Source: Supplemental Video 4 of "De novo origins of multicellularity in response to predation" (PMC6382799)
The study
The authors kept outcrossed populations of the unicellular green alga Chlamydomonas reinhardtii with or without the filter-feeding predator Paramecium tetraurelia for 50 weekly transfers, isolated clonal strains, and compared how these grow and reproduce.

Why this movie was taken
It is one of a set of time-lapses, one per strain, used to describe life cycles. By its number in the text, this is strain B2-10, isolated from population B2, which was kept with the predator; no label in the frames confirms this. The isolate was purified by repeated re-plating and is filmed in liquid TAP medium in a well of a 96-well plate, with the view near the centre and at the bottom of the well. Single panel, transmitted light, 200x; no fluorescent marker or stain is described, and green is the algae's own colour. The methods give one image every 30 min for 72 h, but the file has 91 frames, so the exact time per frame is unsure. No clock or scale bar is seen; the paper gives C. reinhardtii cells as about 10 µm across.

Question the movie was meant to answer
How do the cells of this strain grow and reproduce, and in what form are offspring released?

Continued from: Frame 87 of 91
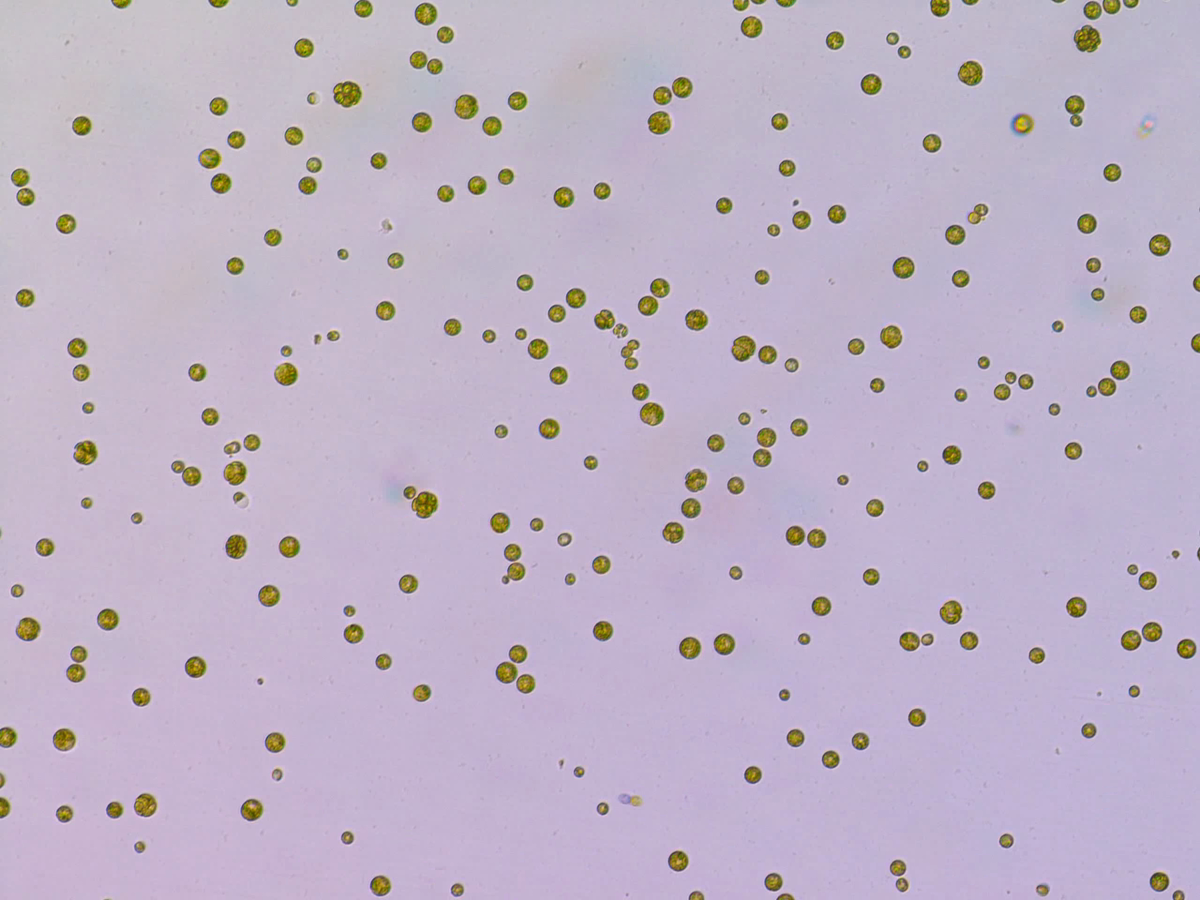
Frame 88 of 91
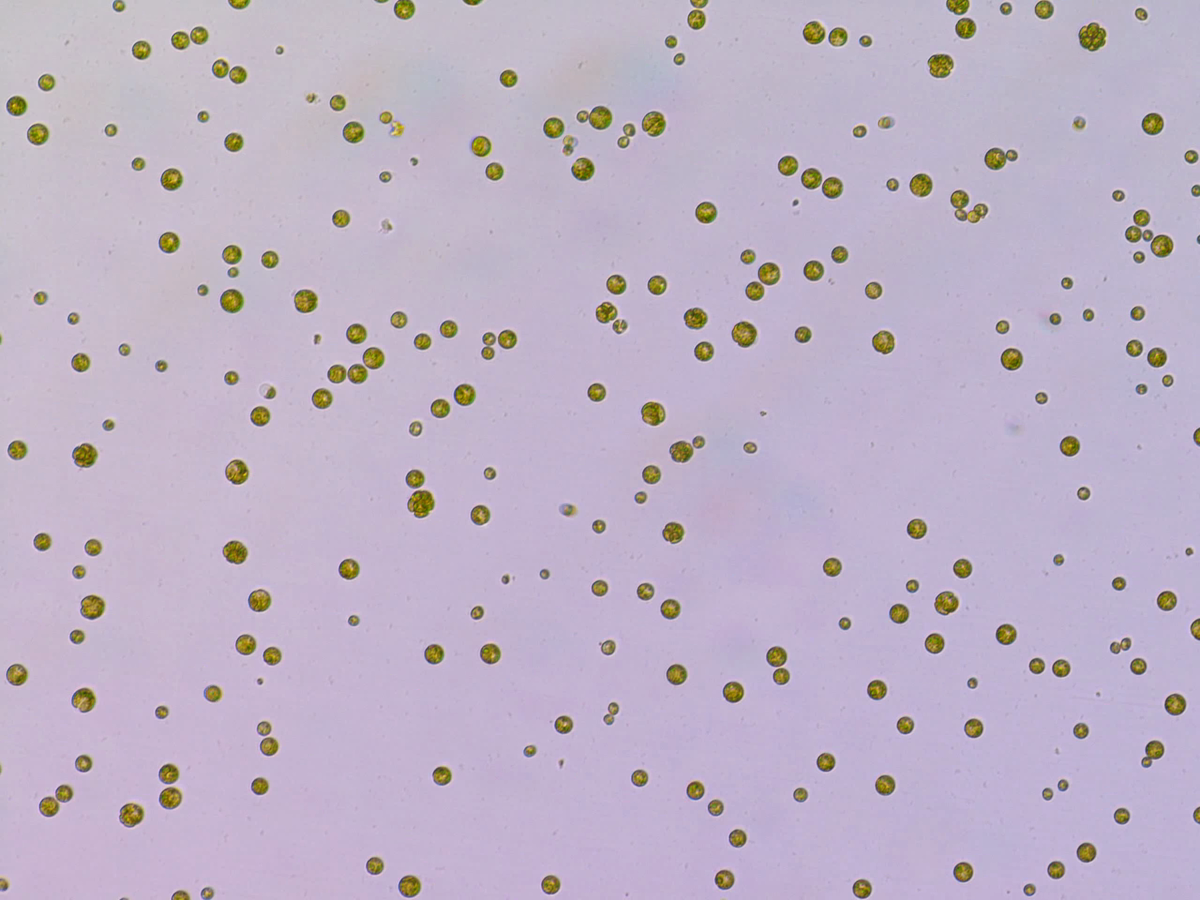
Third-round cleavage advances in several mothers at once, and one brood has probably hatched. The large central cell that was still smooth in the last view now has curved partitions at the same site, so its contents began to divide within one interval. A neighbour just beyond the pale pair has become more lobed, and the mother near the far upper corner has opened into a rosette of distinct rounded daughters. The mid-field brood also bulges more but stays together, probably within the mother wall.

The rosette near the upper edge beside a small pale remnant is gone, while the remnant stays. A few small bodies lie near the site, but no similar group does, so single-cell hatching is likelier than an intact move, though no wall opening is seen.

The three little cells near the centre have left their site, as free swimmers would, so those probable daughters were not bound together. Free cells reshuffle at roughly 240, and the newborn-sized class grows further.

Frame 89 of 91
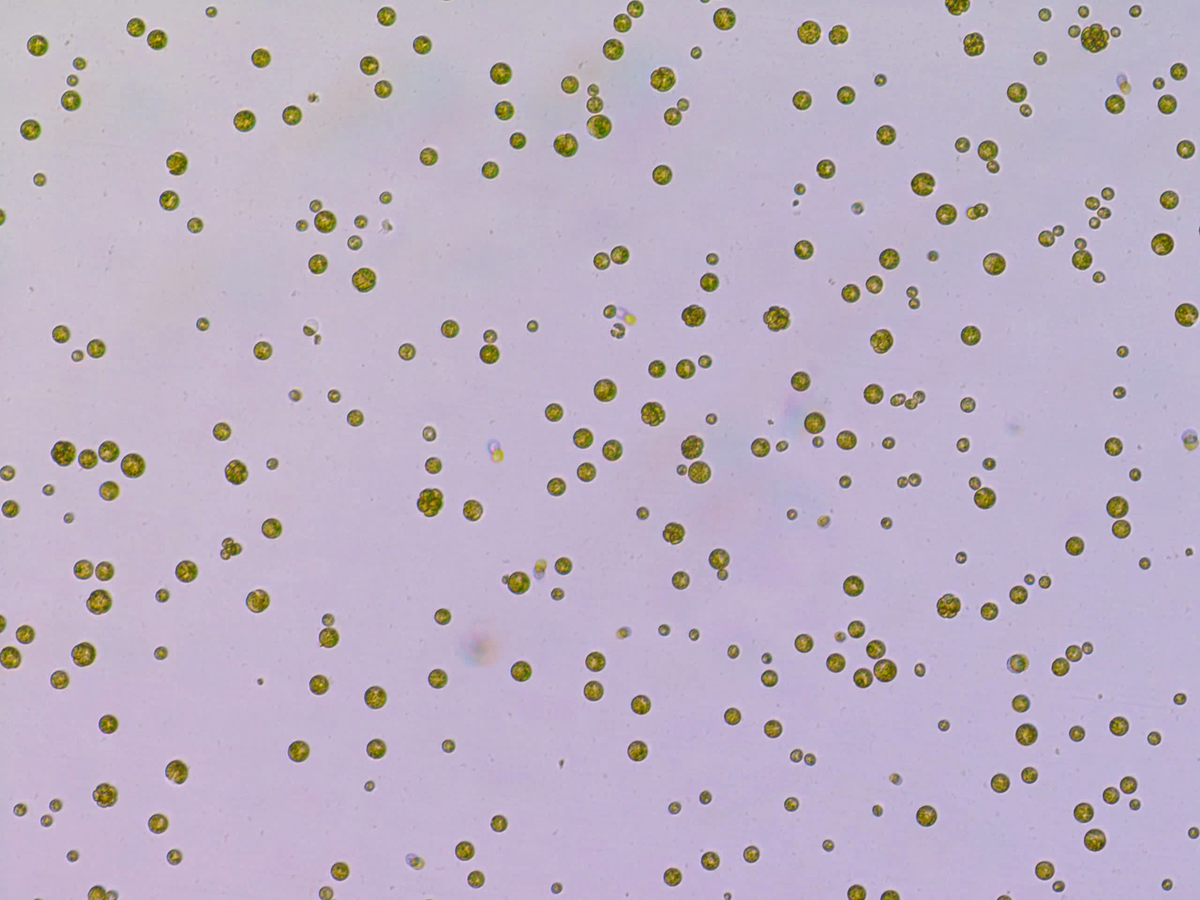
Third-round mothers now cleave and release broods side by side. The central mother that had only a small marginal bulge has become clearly lobed at the same site. Another, toward the opposite side from the old side-edge rosette, has opened from curved partitions into rounded daughters, probably still held by the mother wall.

The strongest sign of release is in the left half of the field, where a knot of about three little cells now lies almost exactly where a large, textured mother sat. The lobed brood touching the pale pair has also gone, leaving only one small cell beside the pair. Both fit hatching, but no wall opening is seen and passing swimmers could contribute. The upper-corner rosette stays put with several new small cells around it, so partial release is possible but unproven.

Free cells rise to roughly 305, many small and in loose pairs or triplets. The gain is split about evenly between newborn-sized and larger cells, so births and settling swimmers probably both contribute.

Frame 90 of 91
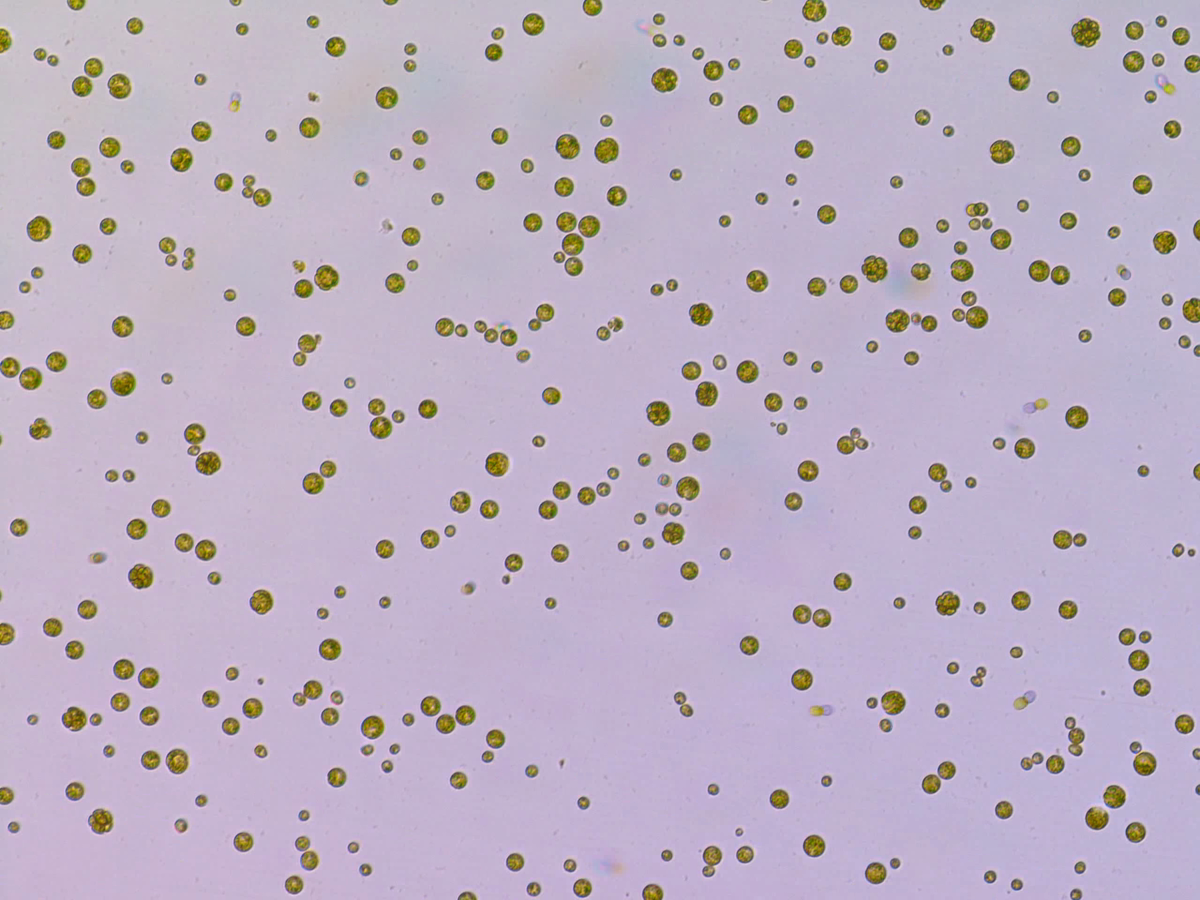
Third-round mothers keep cleaving and holding their broods, while the clearest probable newborns have scattered. The knot of three little cells in the left half is gone and no compact knot lies nearby, so those daughters, if such they were, were not bound together. The brood on the far side of the centre, still at its site, now bulges into sharper, rounder daughters.

The upper-corner rosette is intact while most of its small neighbours have moved away, which weakens my suggestion of partial release; they were probably passing swimmers.

Two other rosettes, one left of the centre and one touching a large cell near the centre, have left their sites. Several small, separate cells lie below the second site, which fits hatching, but a rosette also stands newly above it, so an intact shift remains possible. No wall opening is seen.

Free cells rise again, to roughly 375, and about three-quarters of the increase is newborn-sized, so hatching, in view or close by, now drives the count. Medium and large cells still in G1 or division remain beside them.

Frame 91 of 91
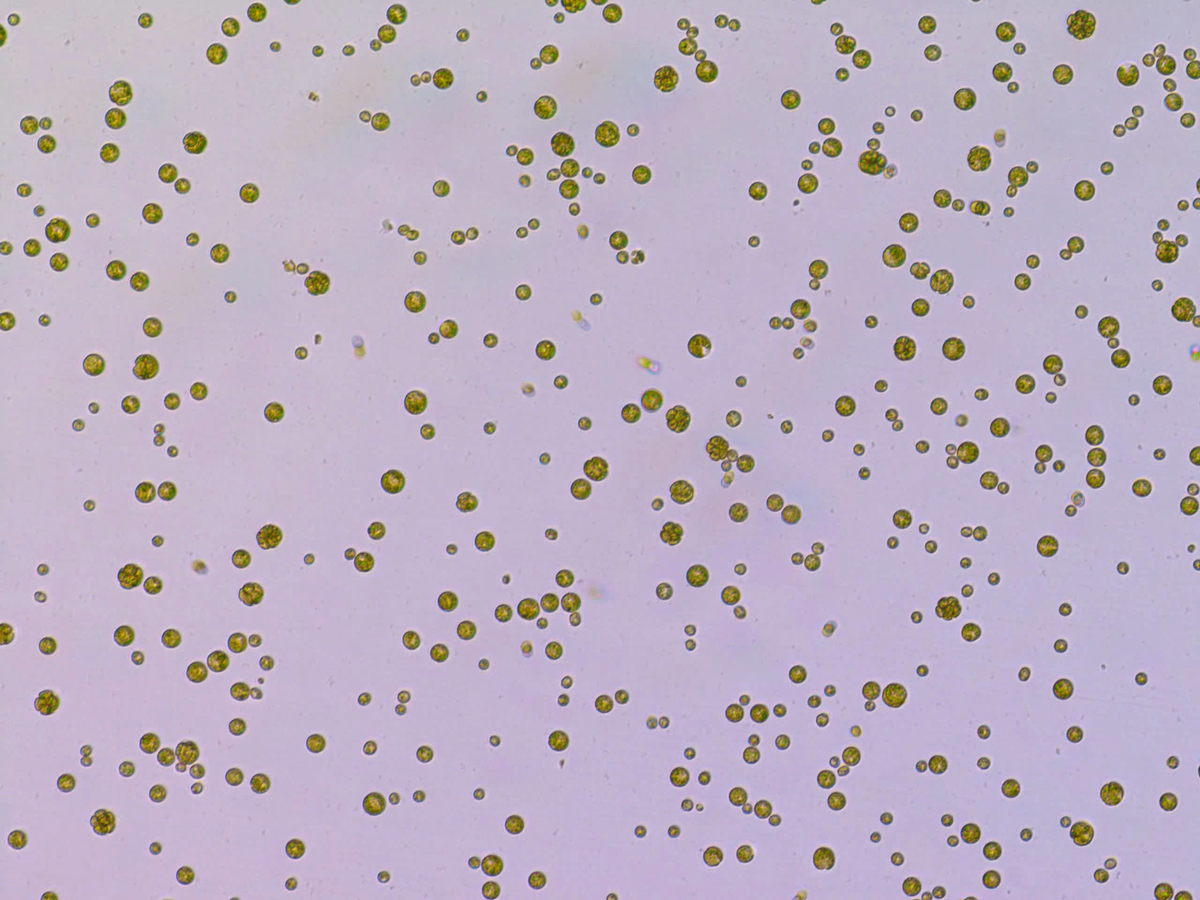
The third round is still under way as the film ends, with mothers cleaving on their own schedules. The large cell just above the mid-field rosette gains curved partitions at its site. A medium-sized neighbour of the vanished rosette right of centre, already indented, now shows only a few lobes, consistent with smaller mothers dividing fewer times. The upper-corner, lower-right and mid-field rosettes hold their broods almost in place.

That vanished rosette left no knot of daughters. One now stands several mother widths above, so hatching and an intact move both remain possible. Cells in view rise to roughly 440, and about half are now newborn-sized. Most of the latest gain is in that class, so births, in view or nearby, outweigh settling.

Over three rounds, single cells enlarge, divide within their own outline, and most likely hatch as separate swimmers. Rosettes look like a passing stage, apart from rare groups that stay together a little longer, such as the squares of four at frames 70 and 71. I see no lasting or growing multicellular offspring despite the probable predator history, though wall opening was never caught and these last broods' fate is unseen.

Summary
In strain B2-10, cells enlarge as single swimmers in a long G1, settle, then divide repeatedly within their own outline, as in multiple fission. Daughters form a rosette, probably held by the mother wall, before the group disappears.

About ten founders, mostly alone, start the film. The first mothers divide around frames 10–17 and most leave their sites by frame 18. Their probable offspring grow through frame 38. Second-round mothers settle and cleave from about frame 42; their rosettes are gone by frame 68. Growth resumes, and a third round spreads from frame 75 until the end, with mothers cleaving, holding and probably releasing broods side by side. Cells in view reach roughly 440, about half of them newborn-sized.

Successive rounds start roughly 32 frames apart, about 16 h at the stated 30 min per frame, or about 26 h if the 91 frames span 72 h. Rounds overlap, so the population isn't tightly synchronised.

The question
The movie answers this partly. Growth and division are clear: single cells enlarge, then cleave internally into rosettes that arise from one mother, not aggregation (frames 10–17, 42–48, 75–80, 85–88).

Release as separate single cells is strongly supported. Rosettes disappear while a distinct class of small free cells grows (frames 16–26, 56–68, 87–91), and small knots appear where mothers stood, then scatter (frames 64–65, 87–90). Two other films of the set (Supplemental Videos 8 and 9) show what retention looks like: clusters stay attached and enlarge to the last frame. Here nothing like that forms. Separate work also classes B2-10 among the unicellular, swimming isolates of its population (PMC5790280).

There are short-lived exceptions. Compact squares of four newborn-sized cells appear at frames 70 and 71, far apart, so either one mobile foursome or two broods stayed together briefly. A few undersized daughters lingered where broods opened (frames 18–20 and 50–53).

Wall opening was never caught and daughters could not be tracked. Rosettes can shift intact by a few mother widths (frames 63–64), so a vacated site alone doesn't prove hatching. The last broods' fate is unseen, and no film was identified as the unselected ancestor.

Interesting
1. Finished-looking rosettes often stay together for several frames (56–58, 75–80), whereas disappearance takes one interval. Hatching may be a separately timed step, and a longer hold could briefly make prey larger. I'm fairly sure of the hold, but not that it differs from the ancestor. Test: image every minute with a wall stain, compare with ancestral strains, and add hatching enzyme.

2. Cells in view fall by about half between frames 78 and 79, from 285 to 150, then recover to roughly 220 by frame 83, while rosettes stay. Shared swimming could explain this; B2-10 swam strongly away from light in other tests (PMC5790280), but no light change is visible here. I'm confident cells left the view, but unsure of the cause. Test: track cells at several depths under controlled light, with a flagella-less mutant as control.

3. Mother size varies, and a medium-sized mother shows only a few lobes (frame 91), whereas large ones form many-lobed rosettes. Division number probably scales with size, as in wild type (PMC10977881). The largest second-round mother left unusually tiny daughters (frames 50–53), so that scaling may sometimes overshoot. My confidence is moderate, since daughters weren't counted reliably. Test: isolate mothers, measure volume and count daughters.

